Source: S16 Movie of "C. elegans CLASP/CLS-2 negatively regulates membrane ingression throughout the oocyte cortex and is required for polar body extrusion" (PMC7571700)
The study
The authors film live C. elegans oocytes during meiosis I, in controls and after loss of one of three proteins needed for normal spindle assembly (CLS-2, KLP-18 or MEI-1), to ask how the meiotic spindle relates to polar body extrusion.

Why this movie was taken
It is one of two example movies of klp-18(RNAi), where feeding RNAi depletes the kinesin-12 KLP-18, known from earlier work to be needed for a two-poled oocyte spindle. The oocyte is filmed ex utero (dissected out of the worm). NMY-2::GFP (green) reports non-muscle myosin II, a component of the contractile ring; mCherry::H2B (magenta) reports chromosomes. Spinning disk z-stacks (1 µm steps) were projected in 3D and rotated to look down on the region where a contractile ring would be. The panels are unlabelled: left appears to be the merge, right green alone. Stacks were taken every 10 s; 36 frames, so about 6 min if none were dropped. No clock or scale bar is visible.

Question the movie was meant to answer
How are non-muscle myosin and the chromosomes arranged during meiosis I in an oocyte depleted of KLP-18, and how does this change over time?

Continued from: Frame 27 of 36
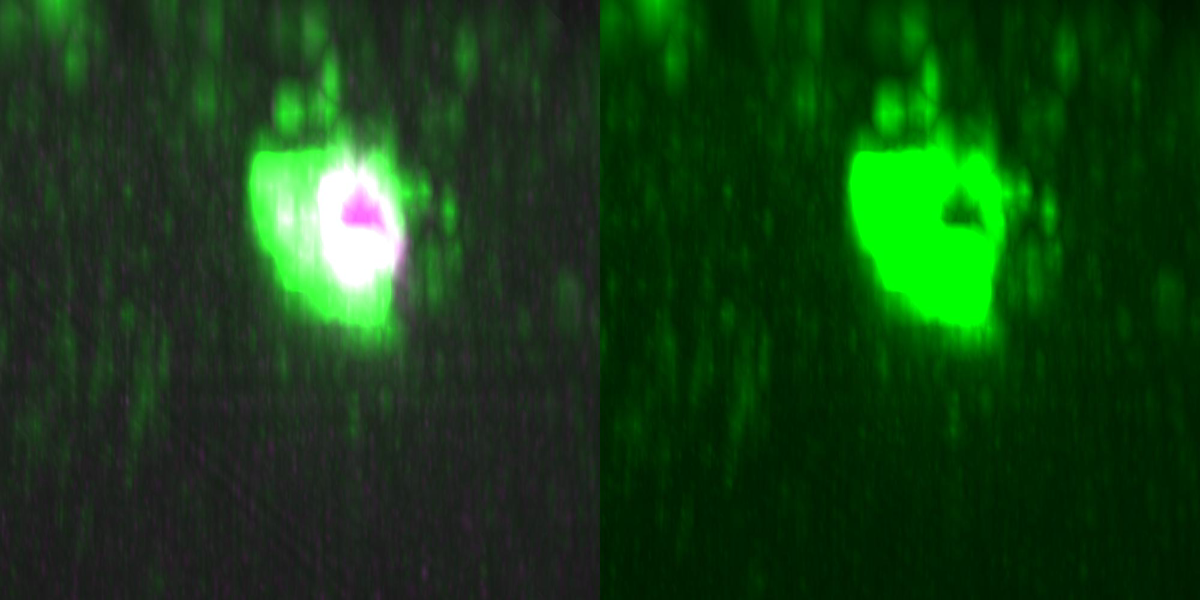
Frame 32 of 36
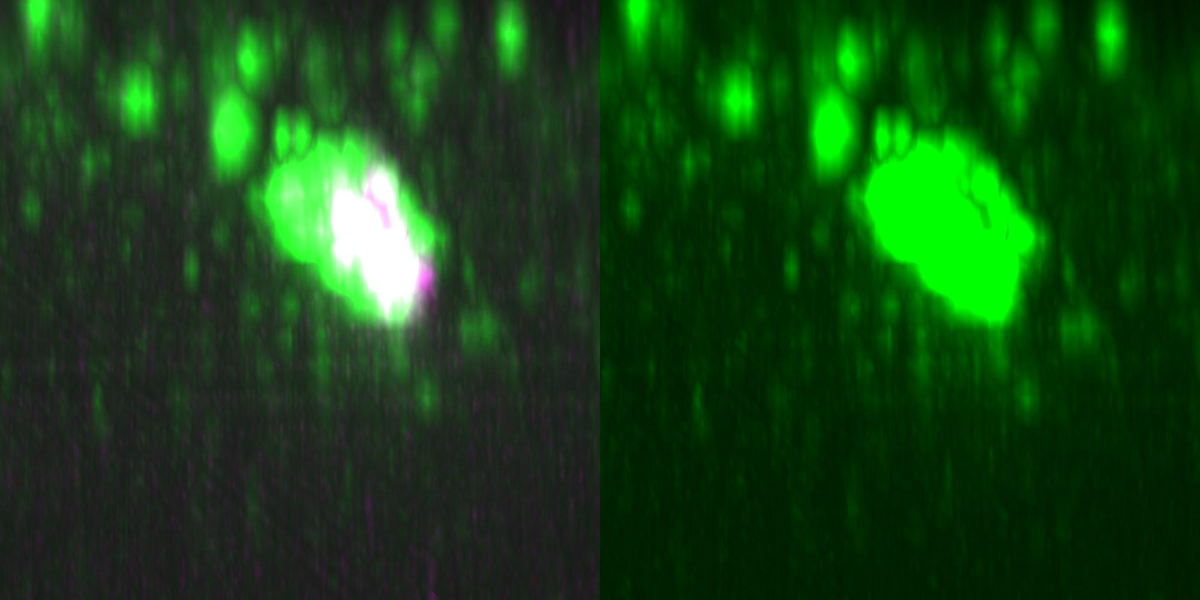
The oocyte again closes most of the opening in its myosin collar. For about 20 s the lumen stays open, at first widening slightly, then NMY-2 brightens in the side arm as a distinct lobe that bulges inward, leaving a curved slit by the last 20 s. The collar becomes an oblique oval and narrows by about a tenth, mainly in the last 30 s, so modest contraction probably acts together with local recruitment and coalescence to fill the opening. Since a similar slit reopened earlier and the signal is near saturation, this is not proof of sealing.

The H2B mass lengthens slightly along the collar's axis, its outer edge peeking past the myosin, and by the end it is indented into a larger body and a smaller lobe still joined to it. Chromosomes may be starting to separate, or turning of the mass may be exposing a shape already present. Earlier rounding was therefore probably at least partly a tilt. No extruded set is resolved.

The cortex is still contractile: the corner bead fuses with the sheet's edge and later looks like paired lobes, while large new patches brighten beyond it and at least one moves inward. Myosin thus keeps assembling around chromosomes without producing a visible polar body.

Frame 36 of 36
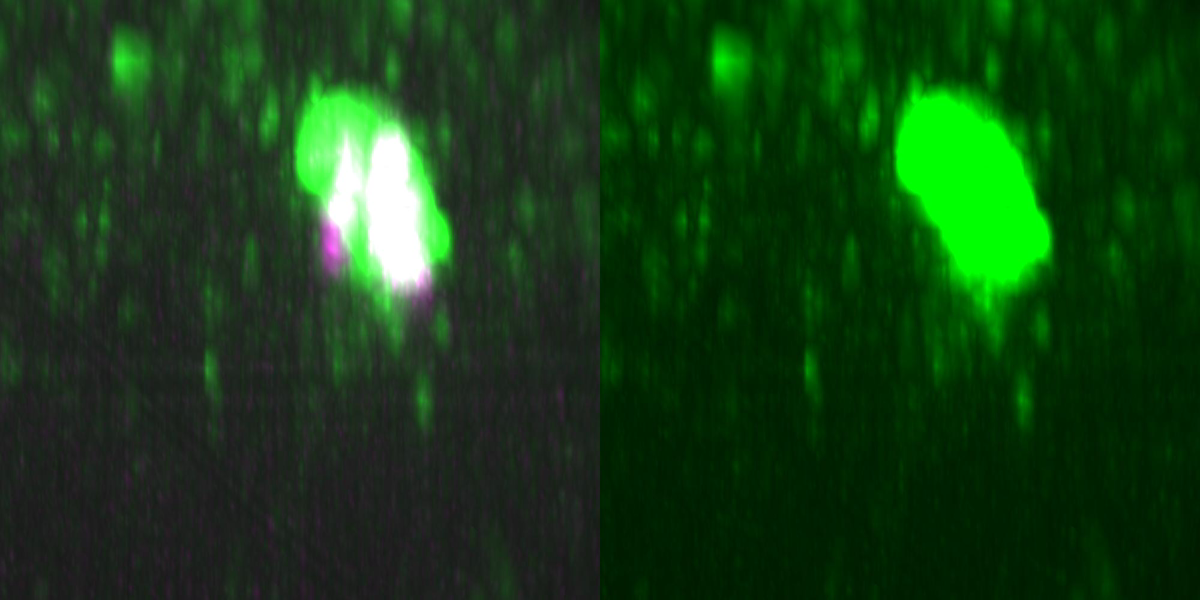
The oocyte closes its myosin collar more completely than before: the curved slit thins over about 20 s, shortens to a fragment, and is gone by the last frame. The collar's outline also smooths and narrows slightly, consistent with contraction, although saturated NMY-2 could hide a remaining lumen. A spur at its trailing end, probably a cable under tension, brightens and then shortens. Most large cortical patches dim or merge into the collar, so cortical contractility may be subsiding.

The H2B mass, already two-lobed, opens a clear gap over the last 20 s and becomes two unequal, side-by-side bodies. The smaller one's tip lies outside the myosin, so it is chromatin and not only NMY-2 signal leaking into the H2B channel. Chromosomes may be separating, contraction could be displacing some of them, or turning of the mass could be revealing an existing gap. Two other KLP-18-depleted oocytes from this study, imaged with a membrane marker, also draw out their H2B and divide it into two clusters, so real separation is plausible. The last slit lay over the larger body, not between the two, so this is not clearly a ring cutting them apart. The movie ends with a compact myosin assembly around the chromosomes, but without clear bipolar segregation or a resolved polar body.

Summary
A C. elegans oocyte normally forms an actomyosin ring around the outer pole of a bipolar spindle and pinches off one chromosome set. In this KLP-18-depleted oocyte, myosin gathers around a single chromosome mass. Scattered NMY-2 patches condense into flanking bands (0–80 s), then cables link these bands to the wider cortex (about 120–150 s). Moving patches and shortening strands suggest contractile flow, probably alongside local RhoA-driven recruitment. The partial ring becomes a C by 170 s and surrounds a small opening over the chromosomes by 190 s. This opening shrinks to a slit and nearly fills (210–220 s), reopens (240 s), rounds within a collar (250 s), narrows again (310 s) and is no longer visible at 350 s. Meanwhile the outer cables are lost and the assembly compacts to a smooth oval, although NMY-2 saturation could hide a residual lumen. The H2B mass doubles in apparent length by 210 s with little change in width, then shortens to near its starting length by 260 s, so stretching, turning or both are involved. It becomes two-lobed by about 310 s and opens into two unequal bodies in the last 20 s. No polar body is resolved.

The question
Partly answered. Without KLP-18, myosin still concentrates around the chromosomes, forming first two flanks (frames 6–13), then a lopsided C (18), a small, nearly closed opening over H2B (20–27) and finally a compact oval overlapping most of the H2B (36). It narrows unevenly and reopens at least once (23–25). In the study's control movies, NMY-2 instead forms a ring around the chromosomes and ends up concentrated between two H2B sets. Here the chromosomes remain one mass through most of the movie, but segregation cannot be excluded: the mass lengthens and later divides in projection, and two membrane-labelled klp-18(RNAi) oocytes from the study also divide their H2B into two clusters. Earlier work reports separated chromosomes moving to the single pole in monopolar anaphase (PMC4481507). Whether the collar encircles, covers or cuts the chromosomes is unclear, because depth is projected and NMY-2 saturates. The movie ends before any extrusion outcome, and one oocyte cannot show how typical this is.

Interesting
First, the opening nearly fills, reopens and fills again (frames 22–36). The ring may be unstable without a central spindle to stabilise it, or the collar may simply tilt; the H2B mass foreshortens while the gap reopens, which makes tilt a serious possibility. In other microtubule-regulator mutants, meiotic rings are also unstable and often gather into bright foci (PMC10569601). I am fairly confident the gap reappears, but not why. Unsaturated imaging with finer z-steps and a membrane marker would separate these, and a central spindle marker could be added.

Second, a long cable feeds one flank, then loses its connection as that flank moves inward (frames 20–23). It may have been an outward tether under tension. I am moderately confident of the timing but not of cause, since disassembly or contraction could also break it. Laser-cutting similar cables and measuring recoil and flank movement would test this.

Third, the H2B mass doubles in apparent length (frames 1–22), shortens (23–27), becomes two-lobed (by 32) and resolves into two unequal bodies under the compact collar (35–36). Chromosomes may separate without a bipolar spindle, or cortical contraction may displace some of them. I am confident of the apparent length change and the final gap, but have low confidence in the cause, because rotation could explain much of both. Unprojected stacks with kinetochore and tubulin markers, followed longer and with or without myosin inhibition, would help.

